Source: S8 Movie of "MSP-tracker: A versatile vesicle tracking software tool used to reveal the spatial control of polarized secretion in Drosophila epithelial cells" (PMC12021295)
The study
The authors hold a tagged cargo in the endoplasmic reticulum (ER) of Drosophila ovarian follicle cells, release it in a synchronous wave by adding biotin (the RUSH system), and track the vesicles that carry it with their own software.

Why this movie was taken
To film an apical cargo, Cadherin 99c (Cad99c), when the motor dynein or the microtubules are disturbed. After a title card there are four parts, in caption order: Dhc8-1/+ (one copy of a slow dynein heavy chain mutation) at stage 9, then stage 8; colcemid (depolymerises microtubules) at stage 9, then stage 8. Grey signal is SBP-Halo-Cad99c labelled with Halo-JF549; ER and Golgi mini-stacks can appear in this channel as well as vesicles. Left: movie; right: same movie with tracks of at least 1 µm net distance overlaid. Live egg chambers, Airyscan fast mode, 4.5 frames per second. The paper's cross-sections have apical towards the top. The printed clock is in seconds; the caption says time is since biotin addition, but the clock may instead count from the start of each clip. No scale bar is visible in the supplied frames.

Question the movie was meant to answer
How do Cad99c vesicles move, how many tracks are there, and in which directions, under each condition and stage?

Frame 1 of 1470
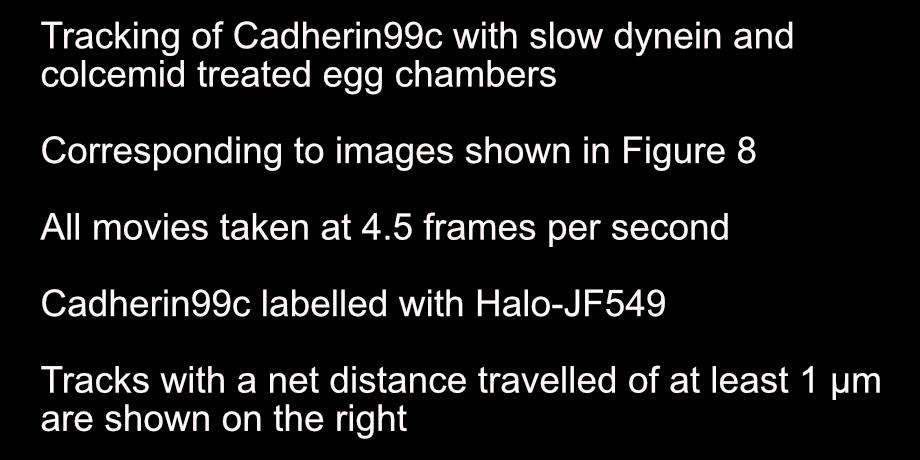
Follicle cells form a single-layered epithelium around the Drosophila germline, with their apical surfaces facing inward toward it. Cad99c is a protocadherin of their apical microvilli, so newly made protein must travel from the ER through Golgi mini-stacks scattered in the cytoplasm, and then to the apical membrane. In the RUSH system, the SBP tag holds Cad99c on a streptavidin hook in the ER until biotin competes it off, which turns continuous secretion into a wave.

From other work, these cells' microtubules are mostly non-centrosomal, with minus ends biased apically, so dynein, a minus-end motor, should carry post-Golgi vesicles apically while plus-end kinesins can pull them basally. Dhc8-1/+ tests whether a slower motor slows the vesicles. Colcemid tests whether directed runs need the tracks at all, and comparing stages 9 and 8 asks whether the answer depends on development.

The state of the cells cannot yet be judged, because this frame is a title card that names the two perturbations and the JF549 label. Its 1 µm net-distance criterion matters biologically: it favours sustained transport over local jiggling, so few tracks would mean few long displacements, not necessarily few vesicles or no secretion.

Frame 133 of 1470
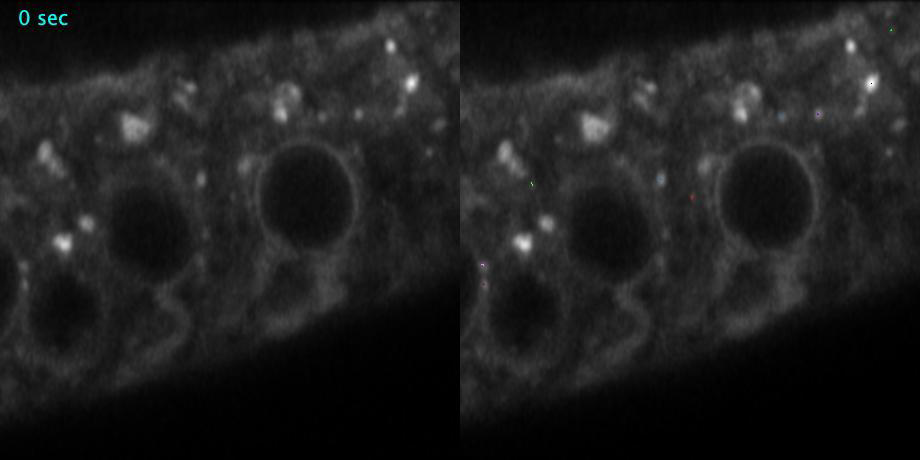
These stage 9 Dhc8-1/+ follicle cells are already in mid-secretion. Cad99c still fills the ER, seen as rims around the dark nuclei and a cytoplasmic haze, but it is also concentrated in bright clumps, mostly between nuclei and apical surface. The clumps, one of them ring-like, are probably Golgi mini-stacks, though some could be ER exit sites or clustered carriers. Cargo held fully on the ER hook should not look like this, so the printed 0 s more likely marks the start of the clip than biotin addition, unless some cargo leaked early.

Smaller puncta lie near the clumps and along the cytoplasm beside the nuclei, and are candidate post-Golgi vesicles. ER-to-Golgi export therefore appears to work with one mutant dynein copy, as expected if the remaining normal motor suffices. The apical border is only faintly labelled, so little Cad99c has visibly accumulated there. A handful of tracks are just starting, so speed and direction cannot yet be read.

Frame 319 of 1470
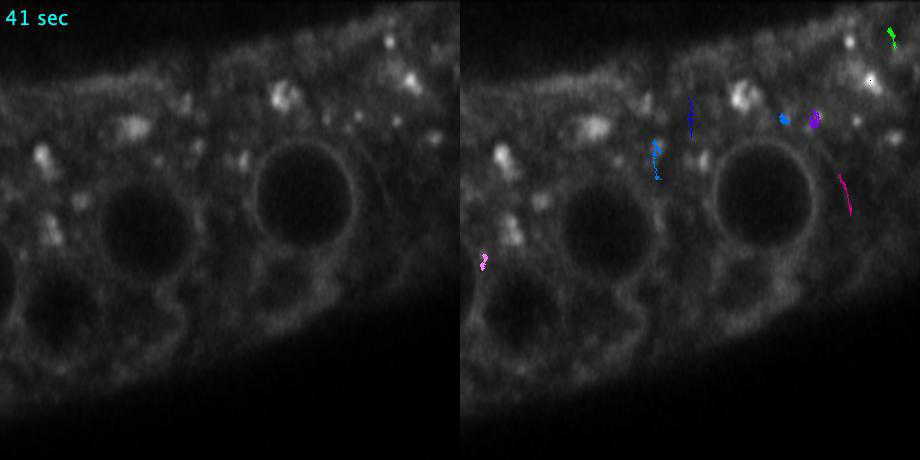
Cad99c vesicles in these stage 9 Dhc8-1/+ cells make intermittent runs in both directions along the apical-basal axis, and basal runs are the more numerous so far. Beside the middle nucleus, one vesicle hardly moves for about 7 s, runs apically within the next 7 s, then lingers near its new position through 41 s. Another, between two nuclei, retraces the same short line repeatedly before heading apically. Two more go apically, one of them beside the right-hand nucleus.

About eight others move basally. The longest leaves the apical cytoplasm at about 19 s and covers nearly one nuclear diameter in 11 s, passing beside the middle nucleus. One more slides mainly sideways beneath the apical surface.

Stop-and-go runs and reversals along aligned paths fit microtubule transport, with kinesin probably opposing dynein or tracks of mixed polarity. An excess of basal runs would suit weakened dynein, but one clip cannot prove that, and slowing cannot be measured without a scale.

The clumps mostly stay put while changing shape, the ring-like one opening and then compacting, consistent with remodelling Golgi. The apical border gains no obvious Cad99c.

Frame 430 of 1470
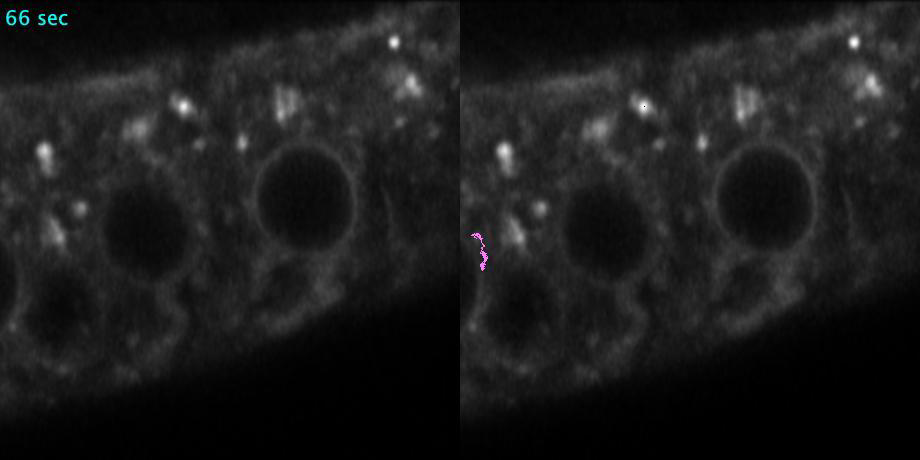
Cad99c vesicles in these stage 9 Dhc8-1/+ cells now move mostly apically, often after long waits. The vesicle above the right-hand nucleus jiggles in place until about 45 s, then runs apically by 57 s, and its neighbour, just as still until then, slips obliquely apically between about 44 and 48 s. The one at the left margin barely advances until 54 s, then creeps apically and turns sideways by 66 s.

The clearest run, from about 56 to 65 s beside the middle nucleus, goes apically along almost the same line that another carrier followed basally at 19-31 s. It covers a similar distance in slightly less time. One microtubule, or a bundle, therefore probably serves both directions, and apical speed here is no lower than basal. Two short tracks near the apical surface run mainly sideways. The only basal run still going, begun earlier, ends by 45 s, and I see no new one. Long pauses could reflect weak dynein, poor microtubule engagement or tethering, and they occur in normal transport too.

A thin Cad99c-labelled line persists beside the right-hand nucleus, probably an ER tubule. The earlier apical track there lay close to it, so it may not have been a vesicle.

An apical clump compacts and brightens by 58 s, suggesting Golgi remodelling or movement into focus. The apical border still shows no obvious gain.

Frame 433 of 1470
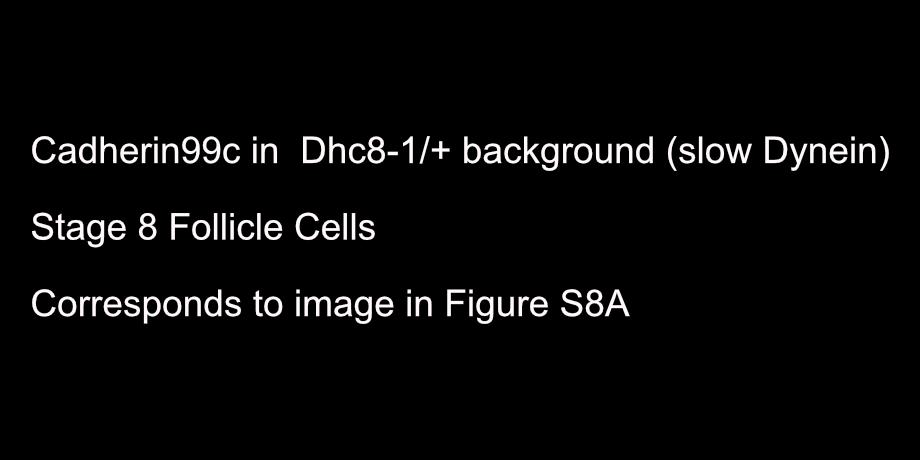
The stage 9 cells leave the movie with Cad99c still mostly in the ER and in apical clumps, and with no clear gain at the apical border. That does not mean secretion failed, because about a minute is short for such a wave, and roughly twenty carriers made runs, about as many apically as basally.

The movie now turns to younger, stage 8 follicle cells with the same single copy of slow dynein. The title card shows no cells, so nothing can yet be said about their transport. From other work, main-body follicle cells become more columnar and secrete more heavily around stage 9 as they cover the oocyte. Microtubule organisation, motor use or cargo load could therefore differ between the stages.

Similar stop-and-go, two-way runs at stage 8 would suggest a shared transport mode. More or fewer tracks would be harder to interpret, since this is a different sample and the time since biotin, cargo level and focal plane may also differ.

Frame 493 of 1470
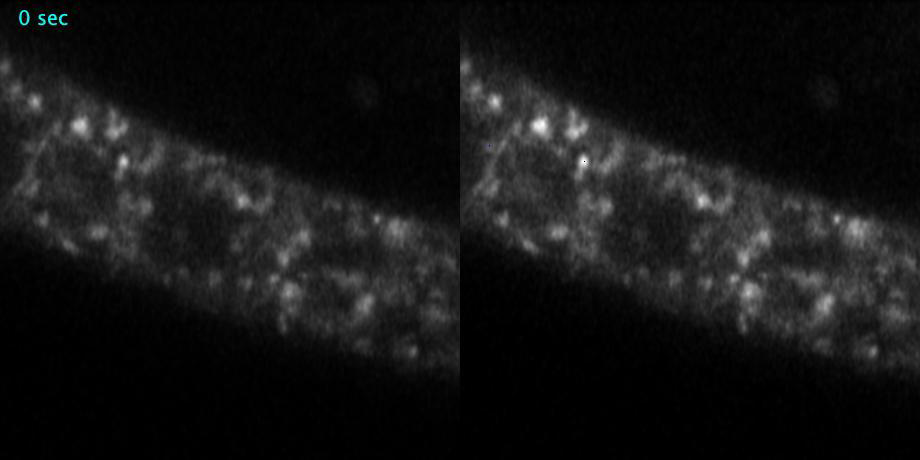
These stage 8 Dhc8-1/+ follicle cells are also already exporting Cad99c from the ER. Cargo is concentrated in bright clumps, probably Golgi mini-stacks, while a fainter ER-like haze still surrounds the dark nuclei. Seeing this at 0 s again, in a second sample, strengthens the view that the clock starts with each clip rather than with biotin.

The clumps are spread more widely than in the stage 9 cells. Some lie between nuclei and the apical surface, but others sit between neighbouring nuclei, and a row of smaller spots lies on the basal side of the central nucleus. Cargo leaving basal stacks would have to pass the nucleus to reach the apical membrane, so long-range transport may matter more for it. The spots could be vesicles, ER exit sites or small Golgi elements; only motion will help separate them.

The apical border shows no distinct Cad99c line. One carrier is just starting to be followed, to the left of the left-hand nucleus, so direction and speed remain unknown. The dot on a bright body between two nuclei only marks the brightest pixel.

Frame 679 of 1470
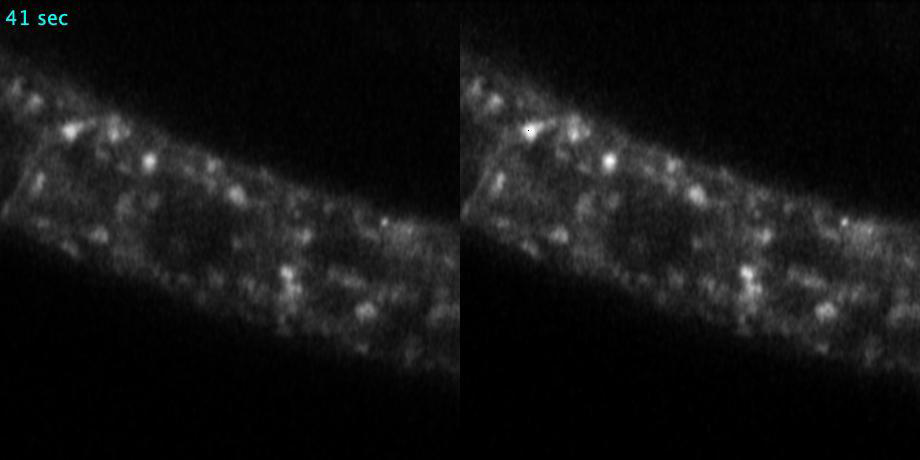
Stage 8 Dhc8-1/+ cells show only four tracked carriers in 41 s, alongside slow rearrangement of larger Cad99c-filled compartments. To the left of the left-hand nucleus, one jiggles for about 14 s and then runs apically by 18 s. On the basal side, beside the central nucleus, another shuttles along a short oblique line from about 1 to 33 s and ends slightly more basal. Beside the same nucleus, a third makes a brief basal run at 32-35 s. The stop-and-go, two-way mode thus resembles stage 9, with no apical bias.

The bright body between the left and central nuclei stays nearly still until 27 s. A small carrier, or a tubule tip, then passes sideways from beside it toward a neighbouring streak at 27-29 s, and the body itself shifts the same way; by 41 s one bright body remains, suggesting fusion or a partner leaving focus. Farther along, a clump creeps basally toward another, while a hook-shaped one compacts by about 20 s. These are probably Golgi elements being moved and remodelled, not secretory carriers. The apical border gains no clear Cad99c.

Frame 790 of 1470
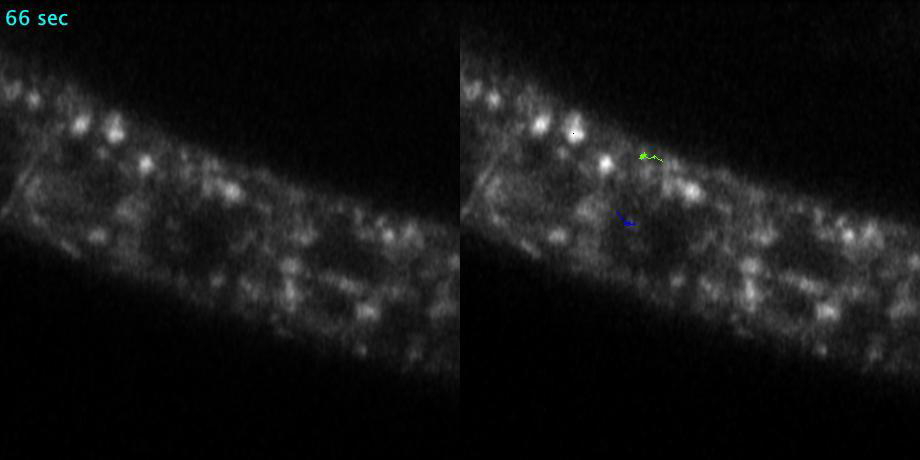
Cad99c carriers in these stage 8 Dhc8-1/+ cells run in mixed directions, one of them along the apical cortex rather than straight toward the membrane. Above the central nucleus it moves almost parallel to the surface from about 47 to 54 s, then jiggles in place until 66 s. It may have reached microtubules or actin lying along the cortex and then been tethered, but neither is labelled, and I see no fusion or gain at the apical border.

The other five runs are short. Three go basally: one in a cell farther along at 43-45 s, one obliquely across the dark nuclear area from 60 s before it dwells, and one at 64 s from just beneath the bright body between the left and central nuclei. Two go apically, beside the central nucleus at about 47 s and between two bright bodies above the left nucleus at 59-61 s. A vesicle cannot cross the nucleus, so the faint objects over it probably pass above or below, or are tracking errors. There is still no apical bias.

The tailed clump above the left nucleus rounds up by 54 s while its neighbour brightens, fitting Golgi remodelling and possibly cargo exchange. The bright body between the left and central nuclei stays single, as expected if fusion occurred, though a partner out of focus remains possible.

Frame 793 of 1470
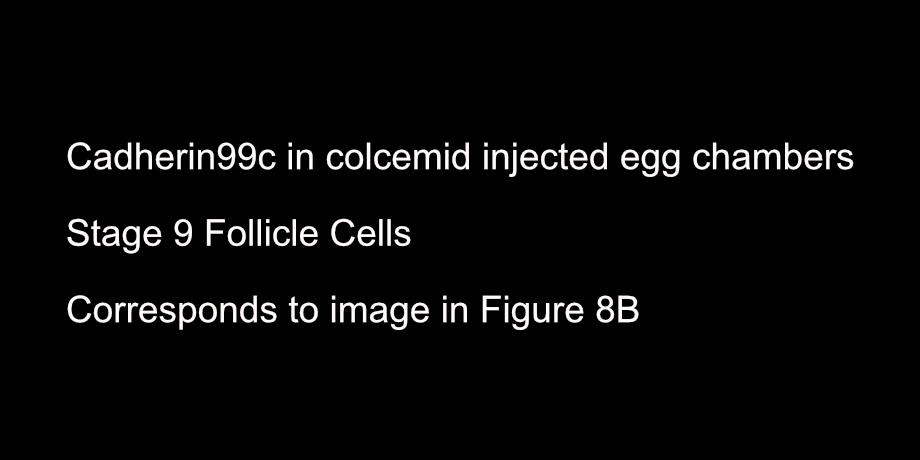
The stage 8 Dhc8-1/+ cells leave the movie with few long runs, no clear apical bias and no visible Cad99c gain at the apical border; most cargo is still in Golgi-like clumps and ER haze.

The question now shifts from motor to track, in stage 9 cells of egg chambers injected with colcemid, though this title card shows no cells. Colcemid binds tubulin and blocks its assembly, so dynamic microtubules shrink away. Unlike one slow dynein copy, this should remove the path for both dynein and kinesin, so runs should fall in both directions.

ER-to-Golgi export may suffer less, because in Drosophila, mini-stacks sit beside ER exit sites and cargo need not travel far. Bright clumps with few or no tracks would fit that split. Any remaining long, straight runs could use drug-resistant microtubules or actin, while wandering ones could reflect diffusion or tissue drift.

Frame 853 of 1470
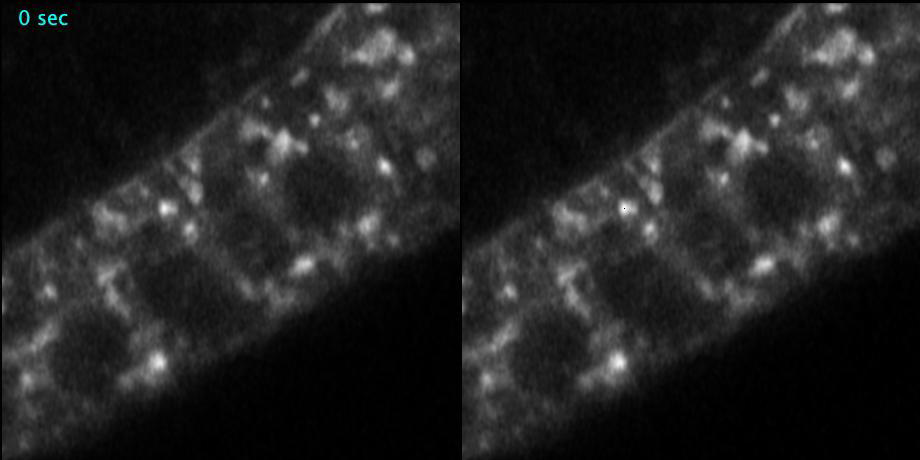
Cad99c has left the ER in bulk in these colcemid-treated stage 9 cells too. It is concentrated in bright clumps, probably Golgi mini-stacks, over a fainter ER haze around the dark nuclei. ER-to-Golgi export therefore does not seem to need intact microtubules, as expected if cargo crosses only a short gap, although the frame cannot show how complete depolymerisation was or whether some export preceded the drug.

The clumps lie apical to, between and basal to the nuclei, whereas in the stage 9 Dhc8-1/+ cells they were mostly apical. Losing microtubules may let Golgi elements spread or stop them being gathered apically, but a different sample or focal plane could also explain this. In other work, colchicine left Rab11 endosomes, which carry Cad99C, on the basal side of follicle cells (PMC4958304), so some basal bodies could be stranded endosomes.

A thin Cad99c line marks part of the apical border, so some cargo may already have arrived there; cortical ER or vesicles beneath the membrane could look similar. No carrier has been tracked yet, so the effect on vesicle runs is still unknown.

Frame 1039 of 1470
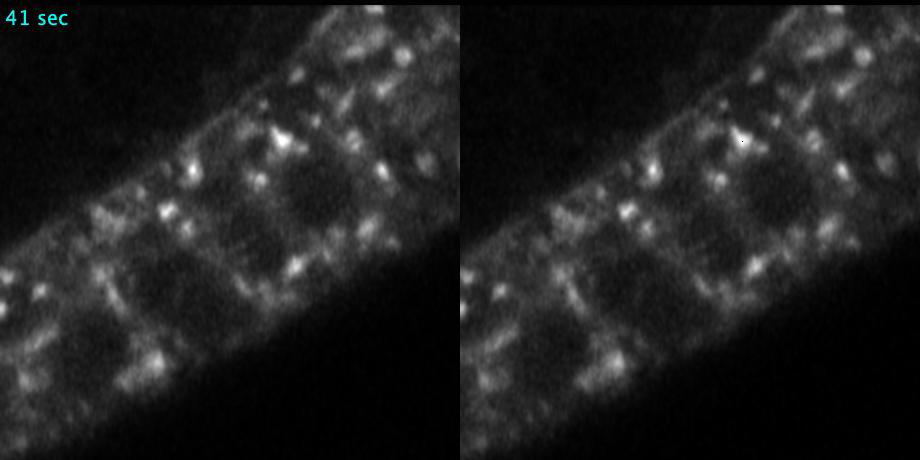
Without a normal microtubule network, few Cad99c carriers in these stage 9 cells travel. Most puncta hold their positions relative to the nuclei for 41 s, and I see six brief tracks with no common direction. The longest, at 7-14 s near the apical border, slides mainly along the epithelium and drifts slightly basally, so it is not a delivery run. Two go basally, at 7-13 s and at 35-36 s. A short one on the basal side at 10-11 s goes apically, and one that starts beside the bright body at the right-hand nucleus, at 26-30 s, moves sideways and then apically. These could use surviving microtubules or cortical actin, or be tracking errors. Sparse, unaligned runs fit lost tracks for both motors, although few runs alone cannot prove it.

Golgi-like clumps still remodel. The sixth track, at 23-25 s, follows the lower of two neighbouring clumps apical to the nuclei as it closes on the other; by 27 s one brighter body is left, probably by coalescing, though a focus change is possible. The apical Cad99c line shows no gain.

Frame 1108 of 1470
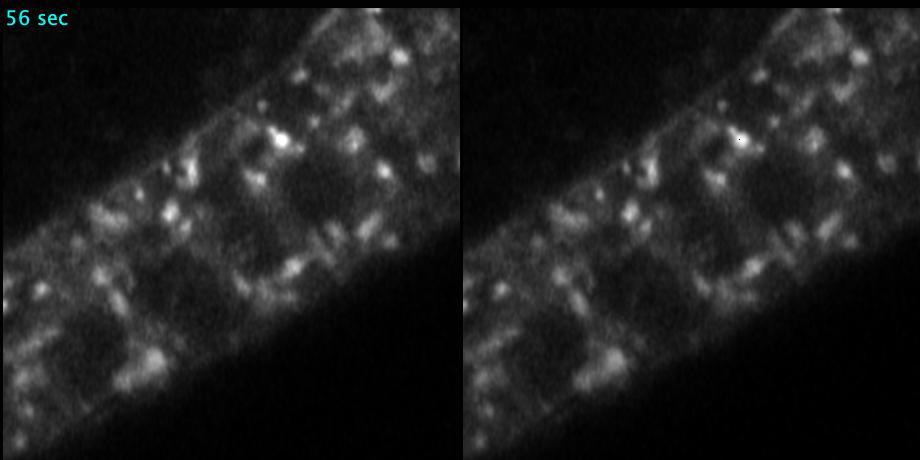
No Cad99c carrier in these colcemid-treated stage 9 cells makes a tracked run from 41 to 56 s, and small puncta beneath the apical border keep their places among their neighbours. They flicker and jiggle by about their own width, as expected of carriers that are tethered or confined by crowded cytoplasm and lack a path for motors. With only six brief tracks in the preceding 41 s, a quiet 15 s could also be chance rather than a further decline. The drug-treated cells are thus not just short of carriers; candidate vesicles are present but go nowhere. Some puncta could still be small Golgi elements, which would stay put anyway.

The larger compartments remain dynamic. A bright clump apical to and between two nuclei turns from lying along the epithelium to lying more apical-basally by 54 s, and a streak beside the left-hand nucleus resolves more clearly into two bodies from about 46 s, through Golgi remodelling or a focus change. Local reshaping therefore seems to persist where long-range transport fails. The apical border gains no Cad99c.

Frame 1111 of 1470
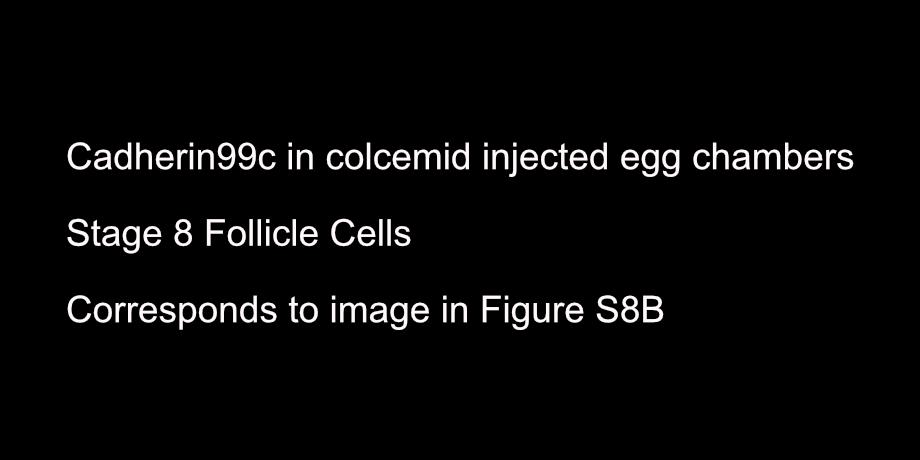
The colcemid-treated stage 9 cells leave the movie with Cad99c still held in bright, locally remodelling Golgi-like bodies and nearly immobile puncta. Their thin apical line shows no gain, so cargo has left the ER but is hardly being carried onward.

The movie now asks whether stage 8 cells depend on microtubules in the same way; this title card shows no cells. If the tracks are shared, stage 8 puncta should also jiggle in place, whichever motor they use. Continued long runs would instead suggest drug-resistant microtubules, incomplete depolymerisation or actin-based movement.

The comparison will be less sensitive than at stage 9, because the stage 8 Dhc8-1/+ cells already made few runs. Clump position will also say little: those cells had clumps between and basal to the nuclei without the drug, which weakens my suggestion that colcemid caused the spread at stage 9.

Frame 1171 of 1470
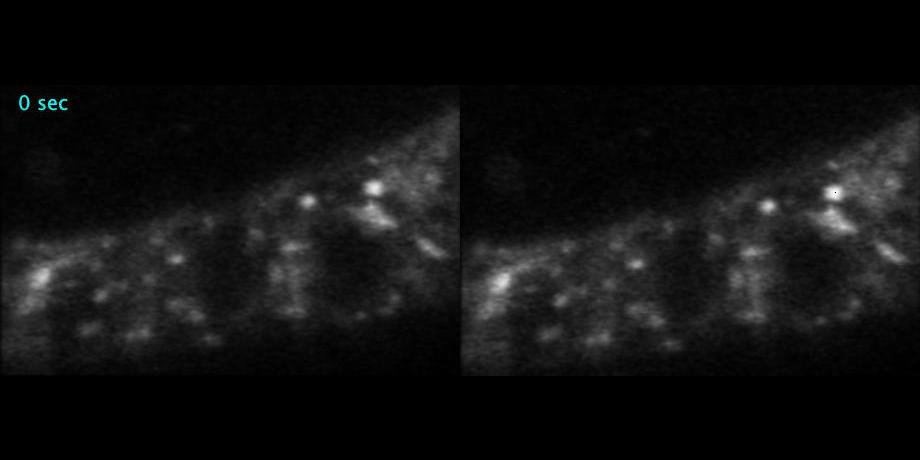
Colcemid-treated stage 8 cells have also moved much of their Cad99c out of the ER. Cargo sits in bright bodies, probably Golgi mini-stacks, above a fainter ER-like haze around the dark nuclei. This second drug-treated sample supports the idea that short-range ER-to-Golgi export can proceed without a normal microtubule network, though some cargo may have left before the drug acted.

The brightest bodies lie apical to the right-hand nucleus, one elongated along its apical side. Others form a column between the nuclei, and small spots line the basal side. The stage 8 Dhc8-1/+ cells had a similar spread, so it need not be a drug effect. The small spots could be stalled carriers, ER exit sites or Golgi fragments.

The apical border shows no distinct Cad99c line. No carrier has been tracked yet, so transport cannot be judged.

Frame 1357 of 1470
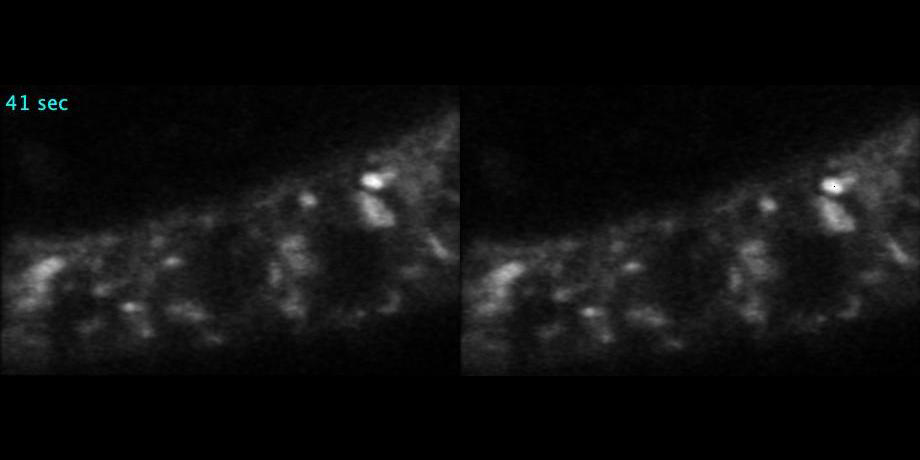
Most carriers in these colcemid-treated stage 8 cells are almost immobile, with two exceptions. On the basal side, to the left of the central nucleus, a Cad99c punctum jiggles for about 6 s and then makes a short, nearly straight apical displacement by 14 s. A bright spot then stays at the end point through 41 s. The second carrier, at 29-33 s, starts beside the streak to the right of the right-hand nucleus and moves obliquely apically toward the bright bodies. Such directed movement is unlike simple jiggling, so both may have used a surviving microtubule or actin, though the tracker could have joined neighbouring puncta. So few tracks fit a shared need for microtubules at both stages, but the stage 8 Dhc8-1/+ cells, with four in the same time, make this a weak contrast.

The larger, probably Golgi, bodies keep reshaping without travelling far. The one apical to the right-hand nucleus turns more apical-basally by 34 s, its bright neighbour extends sideways by 41 s, and the column between nuclei breaks into separate bodies. Remodelling evidently persists, although focus shifts may contribute. The apical border gains no obvious Cad99c.

